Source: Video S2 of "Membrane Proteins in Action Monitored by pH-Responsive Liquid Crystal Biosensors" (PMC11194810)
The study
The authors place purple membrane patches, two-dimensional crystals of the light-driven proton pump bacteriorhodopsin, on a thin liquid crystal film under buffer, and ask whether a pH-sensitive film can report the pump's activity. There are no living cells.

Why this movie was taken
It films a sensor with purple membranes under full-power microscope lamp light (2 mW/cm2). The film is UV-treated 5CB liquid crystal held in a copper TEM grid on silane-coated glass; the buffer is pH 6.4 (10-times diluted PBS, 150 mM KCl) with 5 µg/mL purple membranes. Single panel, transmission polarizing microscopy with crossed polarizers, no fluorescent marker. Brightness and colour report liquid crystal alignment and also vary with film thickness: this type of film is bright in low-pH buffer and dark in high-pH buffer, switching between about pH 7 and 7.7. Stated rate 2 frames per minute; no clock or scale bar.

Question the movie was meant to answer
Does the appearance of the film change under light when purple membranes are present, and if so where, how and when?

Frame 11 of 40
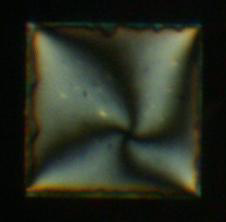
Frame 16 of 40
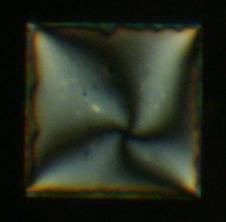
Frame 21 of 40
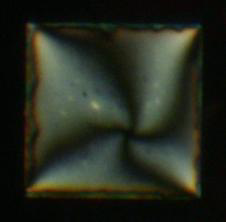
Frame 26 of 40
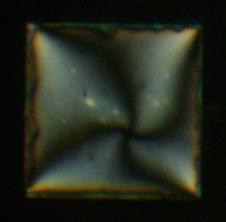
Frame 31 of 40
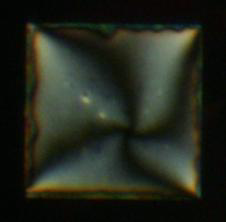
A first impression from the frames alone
Graded darkening that spreads from the defect after a lag. Frames: brightness holds for about 3-4 minutes, then falls almost linearly. By the end about half is lost immediately around the core, about a quarter halfway to the walls and about 6% in the corners (values from the notes). No sharp dark front or patch nucleates. Knowledge: a pure in-plane turn of 5CB leaves the average round a defect unchanged, so retardation must fall. Inference: the interface tilts upward slowly, in the direction a pH rise would push it. The lag could be consumption of local buffer capacity before the switching range is approached. Adsorbed membrane lipid, thinning or a direct light effect could give the same course.

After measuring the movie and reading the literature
Liquid crystal film darkens most around its defect
In the one film with a central defect (1 of 6 movies), brightness holds for about four minutes under the lamp and then falls for the rest of 20 minutes, most strongly around the defect, whose dark centre becomes about 1.7 times wider; whether the proton pumps cause this is untested.

First, what could not be tested. No movie or figure gives light off/on, a membrane-free UV-treated film, an inactive pump or a buffer series. The defect-centred part rests on one defect in one film (1 of 6 movies). So cause is untested.

The film is bright because the liquid crystal lies flat at the water side and stands upright at the glass. If the water side tilts upright, as at higher pH, the film darkens.

The observation holds. Brightness stays level for 4.4 ± 0.2 min and then falls by 21% overall: about half near the defect, 7-10% in the corners. Loss follows distance from the defect (R2 0.72), not from the middle of the square (0.25). Lamp fading, drift and splices are ruled out.

"Spreads" needs narrowing. Darkening starts nearly everywhere at once, perhaps a minute later in the outermost ring. What grows is the dark core: half-height radius 8.9 to 15.1 px, almost none of it in the first 6 minutes, whichever centre or colour channel is used. The brushes also turn by about 12 degrees near the core, but ring averages fall too, so retardance must fall.

Part of the gradient could be optical, since brightness saturates with retardance. A uniform fractional fall fits the outer rings and, on BIC, even beats a fully free model. It misses the inner rings, and a two-parameter graded model beats it clearly under both camera gammas. That fit runs to its bounds, so I keep the direction and not the numbers. Core widening through weaker anchoring is inference.

The buffer explanation of the lag is weak. During the lag the walls change colour and then return, so something else is settling; focus or white balance may contribute. S4 also starts slowly for 4-6 minutes at one fifth of the light. It is one other film and slowed only by half, so this is a hint.

Pumping as driver of the film-wide change is open. For it: the pH direction in Fig. S9 and unchanged PBA films without membranes. Against it: no control in this film type, opposing patches should cancel (inference), and a PBA film in Fig. 3 changed background colour under ambient light before the full lamp.

The paper shows this movie in Fig. S7 and a mean-brightness fall for S4-S6 in Fig. 7, not the lag, gradient or core. Continuous tilting with amphiphile coverage and the acid switch in UV-treated 5CB are known. I score it a new case of a known kind.

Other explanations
1. Buffer-capacity lag (first reader), about 15%. For: a lag exists. Against: S4 has a slow phase of similar length at one fifth of the power, and walls change colour during the lag. Caution: other film, half-rate slowing only.
2. Relaxation after start (interface, temperature, focus, white balance) overlapping the darkening, about 50% for the lag. For: wall colour transient, S4 early phase, little in S5. Edge gradient changes too (7.35, 6.1, 7.8), so focus may contribute. Early reddening differs in size between regions, which argues against white balance alone.
3. Uniform fractional retardance fall, gradient made by optical saturation, about 30%. For: predicts outer rings fairly well and beats the fully free model on BIC. Against: misses the inner rings in all three channels; loses to the two-parameter graded model.
4. Lag as an optical plateau at maximum brightness, about 10%. Against: R/B first rises.
5. Direct lamp effect, acid accumulation at the interface, or slow response to membranes settling, together about 45% for the film-wide part. For: no membrane-free UV-treated film is shown; Fig. 3b-c changes without the lamp. Against: PBA film without membranes and plain 5CB with membranes look unchanged at 20 min; endpoints only.
6. Thinning, about 10%. Against: wall edges return to start.
7. Lamp fading or exposure drift, under 3%: losses range from 50% to 7% within one frame.
8. In-plane turning alone, under 3%: ring means fall.

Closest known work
PMC11194810 (source, opened): same movie as stills, light-dependent fall of mean intensity in a sister film. Left as new: lag, defect-centred gradient, core widening, wall colour transient.
PMC8877457 (review, opened at passages): UV-treated 5CB turns planar to homeotropic when its acid is deprotonated, e.g. with urease; same chemistry, no defect-centred kinetics in the passages read.
PMC9658472 (simulation, opened at passages): continuous planar-tilted-homeotropic change with amphiphile coverage, said to agree with experiment; same graded tilt, no defect, no pH.
PMC11966745 (opened at passages): purple membranes drive local pH-dependent gelation with delays of 7, 22 and 55 min by membrane type; different readout.
PMC3876101 (abstract only): defect core explodes as a hybrid nematic cell thins; driven by confinement at nanometre scale.
PMC5459947 (abstract only): boojums in hybrid films on water; no pH.

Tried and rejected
Lamp fading, drift, splices. Geometric-centre dimming. Travelling front. Lag as a pure optical plateau. Error in the core centre or one colour channel as the source of widening. Absolute retardance in nm: degenerate in the main movie and rms residuals of 3-9% in S4-S6 with rates depending on assumed gamma and wavelengths. Fivefold rate with fivefold light (Fig. 7 slopes) could not be confirmed in colour: raw lnR/G moved -0.014/min in S4 and -0.022/min in S5, but lamp colour differs. Rotation at r=6 px too noisy.

